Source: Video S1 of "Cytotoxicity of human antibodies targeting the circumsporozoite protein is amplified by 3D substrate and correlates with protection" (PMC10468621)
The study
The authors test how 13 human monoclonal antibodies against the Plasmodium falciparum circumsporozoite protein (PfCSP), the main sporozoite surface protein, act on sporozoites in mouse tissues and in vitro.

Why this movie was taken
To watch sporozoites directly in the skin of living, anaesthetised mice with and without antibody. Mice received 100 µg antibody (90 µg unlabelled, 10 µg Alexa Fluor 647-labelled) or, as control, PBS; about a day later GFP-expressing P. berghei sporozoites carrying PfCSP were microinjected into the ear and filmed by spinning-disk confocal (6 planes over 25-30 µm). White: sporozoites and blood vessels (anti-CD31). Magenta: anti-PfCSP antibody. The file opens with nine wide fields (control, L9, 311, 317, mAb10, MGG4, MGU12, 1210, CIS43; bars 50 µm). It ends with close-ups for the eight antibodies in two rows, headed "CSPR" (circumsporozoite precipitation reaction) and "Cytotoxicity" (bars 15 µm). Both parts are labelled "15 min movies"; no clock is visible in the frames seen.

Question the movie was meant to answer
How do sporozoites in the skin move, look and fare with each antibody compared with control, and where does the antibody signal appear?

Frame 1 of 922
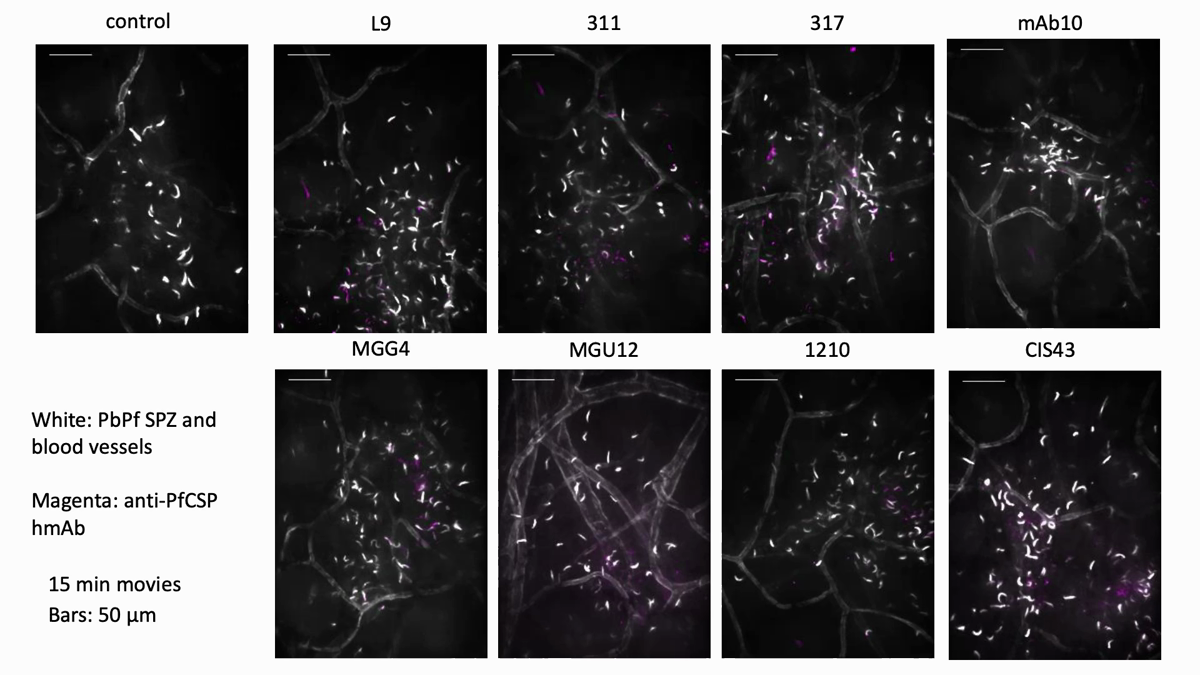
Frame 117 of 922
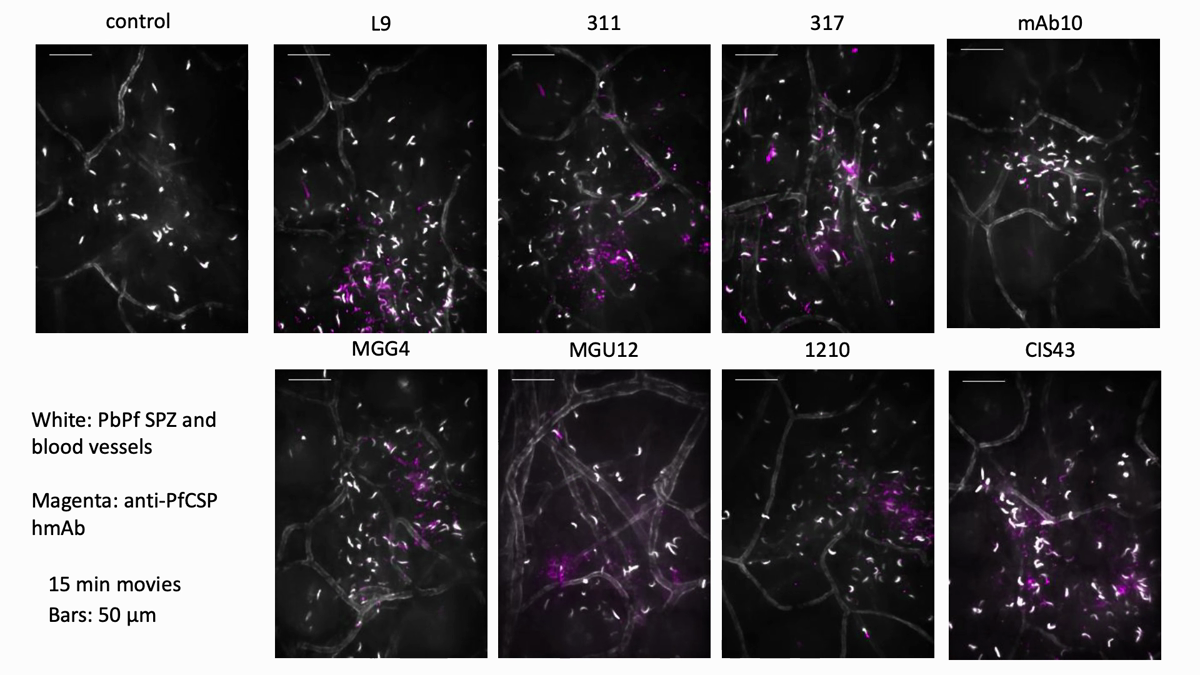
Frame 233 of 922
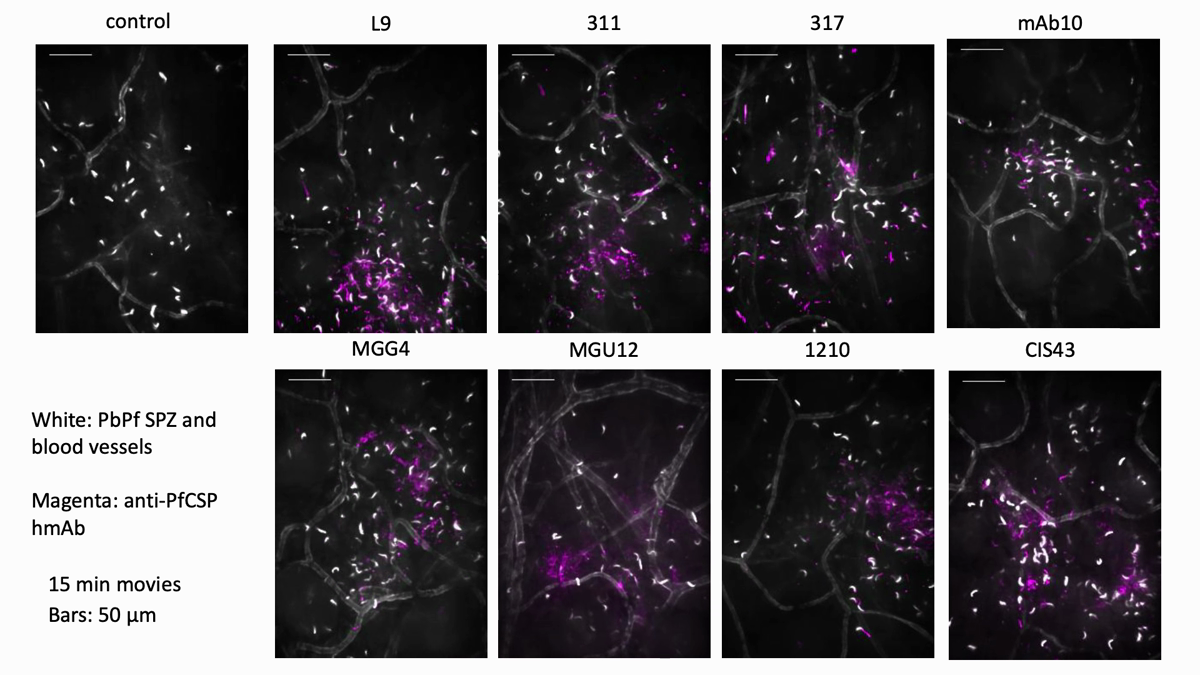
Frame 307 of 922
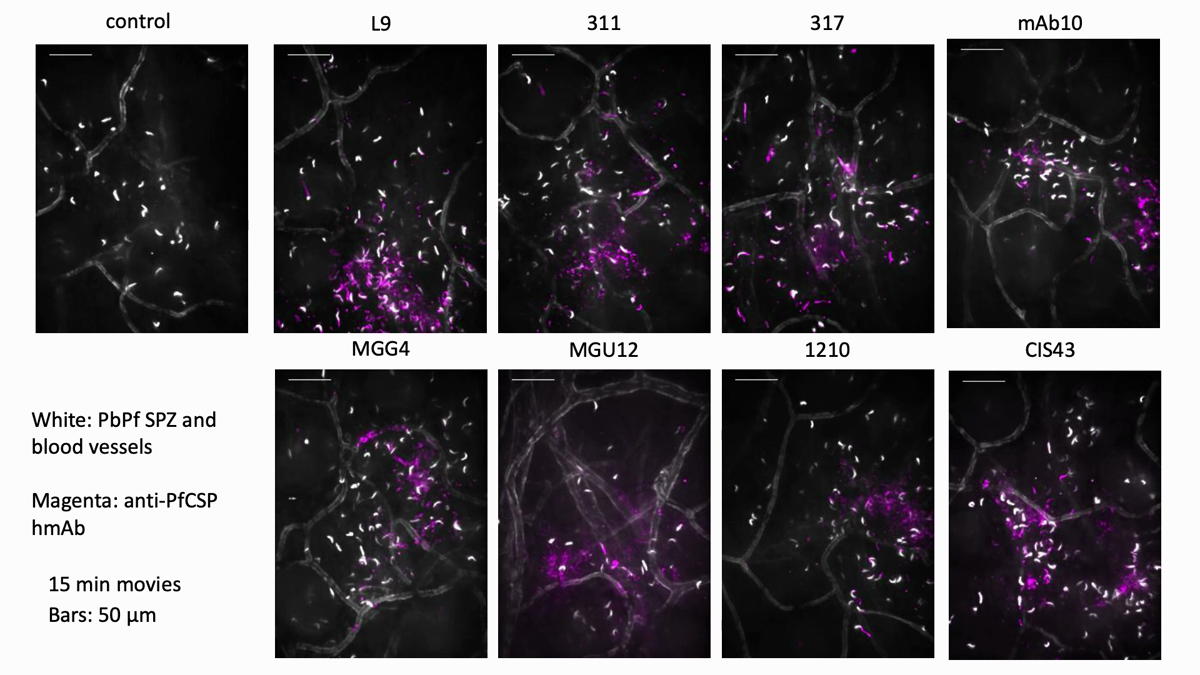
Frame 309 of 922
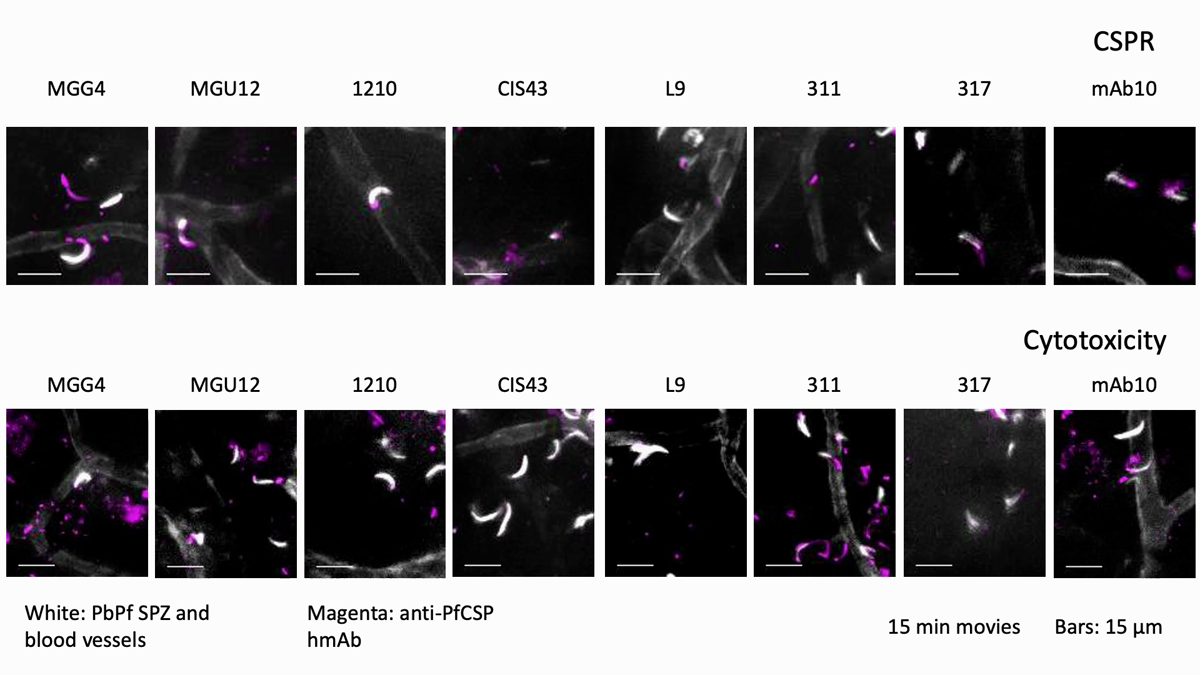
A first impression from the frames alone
CSP-antibody deposits build up in a restricted zone, often to one side of the parasite cluster. If every gliding parasite shed CSP equally into evenly loaded skin, deposits should follow parasite density. Instead, the 1210 patch sits at the edge of the field while most parasites lie elsewhere. The later mAb10 patch forms away from its cluster, and L9's tangle occupies only part of the parasite-rich region. These zones thicken in place while bright parasites outside them carry little visible label. My guess is that antibody is locally unequal, for example where the needle ruptured a vessel and plasma IgG leaked. Other possibilities are soluble CSP from the injected bolus, or parasites that shed heavily only where they are confined. Antibody exposure, rather than antibody identity alone, could then decide a parasite's fate.

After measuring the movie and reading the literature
Antibody-bound parasite coat builds up in skin patches
In mouse skin, shed malaria coat protein bound by antibody gathers in patches in all eight antibody-treated fields filmed, and in four of them two tests show more build-up than parasite time there predicts, for a reason the movie cannot settle.

The claim that antibody supply differs across the skin needs an irrelevant labelled IgG or plasma marker, and the claim that it decides fate needs deaths scored by place. Neither was available or done, so cause and fate stay open. There is one field per antibody and no other movie.

What is seen is solid. A gliding sporozoite can shed its coat as antibody-bound deposit. Magenta builds up in eight of eight antibody fields and not in the control field. Half the gain falls in 4-13% of each field, areas holding 13-37% of parasite time. Deposits nonetheless follow parasites across whole fields in all eight, though hardly within occupied skin for 317 and MGU12.

Is a patch more than parasite time? Zones drawn from the first half took more second-half gain per residence, with an interval above 1, in six of eight fields, not in mAb10 or MGU12. After removing residence, dim parasites and brightness, excess persisted in place in five of eight; not in 311, MGU12 or L9. Both tests agree in four: MGG4, CIS43, 1210 and 317. Of the reader's examples, 1210 stands best, though it reaches the frame edge; L9 is largely explained by parasites, and mAb10, MGU12 and 311 are mixed.

New label appears where a visible parasite is, or has just been, more often than at the same pixels at other times in eight of eight fields, though barely in MGG4. Beside parked parasites the gain clearly exceeds that at passed-through sites in five of eight. In one MGU12 event a parasite halts by a capillary and a cloud spreads slowly from it, as trapped material would. Faint magenta already lay along that capillary, so a leak is not excluded there.

For unequal supply, neighbouring parked parasites gain alike in five of eight fields, and vessel magenta exceeds its surroundings in 317, L9 and CIS43. Against it, the MGU12 patch far outshines its vessels, so antigen must gather antibody, and vessel-dye background is flat or falling in six of eight zones, a weak negative. Saturated white hides label on bright parasites, so whether outsiders are unlabelled cannot be settled.

The paper describes shedding, and many parasites moving without it, but maps no deposits and lists tissue antibody concentration as not evaluated. Restricted CSP-antibody precipitate at bite sites was reported in 2009. Left as new is live growth, in four of eight fields beyond what parasite time predicts.

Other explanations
1. Unequal antibody supply, e.g. plasma leak (main cause about 20%, contributor about 30%). The needed test, an irrelevant labelled IgG or dextran, cannot be run. For: neighbouring parked parasites 15-35 um apart gain alike above null in 5 of 8: L9 0.29, MGG4 0.22, MGU12 0.58, 1210 0.17, CIS43 0.17; not in 311 (0.06), 317 (0.07) or mAb10 (0.02). Starting haze ranks with residual gain in MGU12 0.54 and CIS43 0.39; haze may be out-of-focus deposit and the peaks differ. Vessel magenta does exceed surroundings in 317 (8.8 v 1.8), L9 (2.7 v 0.6) and CIS43 (10.1 v 7.7), though deposits on vessels could do this. The pre-existing capillary haze in MGU12 fits too. Against: in MGU12 vessels are 8.4 v 7.4 and in 1210 0.13 v 0.04, while the MGU12 patch reaches 60-107, so antigen must gather antibody and leak could only raise supply; display scaling is unknown. 488 background, which free anti-CD31 could raise, fell or held in 7 of 8 zones (MGU12 22 to 19, 1210 19 to 13) and rose in mAb10 (28 to 31) and by 1 unit in MGG4 (27 to 28), i.e. flat or falling in 6 of 8 strictly. Weak, without a positive control.
2. Soluble CSP from the injected bolus (about 10%). For: gain ranks with starting parasites in 4 of 8 (1210 0.51, L9 0.49, CIS43 0.44, MGG4 0.37); early deposits also predict later residual gain (311 0.69, MGG4 0.66, 1210 0.60). Against: 4 of 8 near zero (311 0.13, 317 -0.06, mAb10 -0.08, MGU12 -0.10); the mAb10 zone thickens late; the MGU12 cloud starts during the movie.
3. Depth, saturation, display scaling, frame edges (about 15%). For: 1210 zone parasites are dimmer (82 v 102), whites clip, projection of 25-30 um. Against: 5 of 8 persist with brightness and dim parasites modelled.
Percentages are judgements.

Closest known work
Nearest: PMC2667259 (opened at passages). In 3D11-immune mice, Protein A stain was restricted to where the proboscis had deposited sporozoites, and bound parasites and precipitated material between them; soluble CSP in saliva is proposed. Same: a local CSP-antibody precipitate at the inoculation site. Left as new: live growth over 15 min and, in 4 of 8 fields, more build-up than parasite residence predicts.
PMC10468621 (source, opened): same shedding, no field map.
PMC9561690 (opened at passages): anti-CSP antibody shed in spots and trails in vitro; a subset keeps moving; no skin map in passages read.
PMC6247089 (opened at passages): 3D11 slows sporozoites in skin dose-dependently; no antibody map in passages read.
PMC8033530 (opened at passages): antibody slows P. falciparum in mouse skin; no deposits in passages read.
PMC10124839 (opened at passages): antibody reaches skin, taken to equilibrate by about a day, so general exposure is expected.
PMC11828480 (opened at passages): cites CSP shedding in skin; work is on liver.
Aliprandini 2018 not found in the open searches.

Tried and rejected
Zones drawn from total gain are circular; replaced by first-half zones scored on second-half gain. A plain tile permutation made 8 of 8 significant; the stricter spatial null left 5 of 8. Excess label on moving parasites inside zones shrank, vanished or reversed after nearby-background subtraction and is not used. The field-wide chance in a check (14-34%) was too lenient; a check with same-pixel and neighbouring controls replaces it, and the contrast shrank. Bolus as general cause fails in 4 of 8 fields. A rise in vessel-dye background was not seen in 6 of 8 zones, and was small in mAb10 and MGG4. Not run: deaths by zone, boundary-crossing tracks, hand validation of tracking.

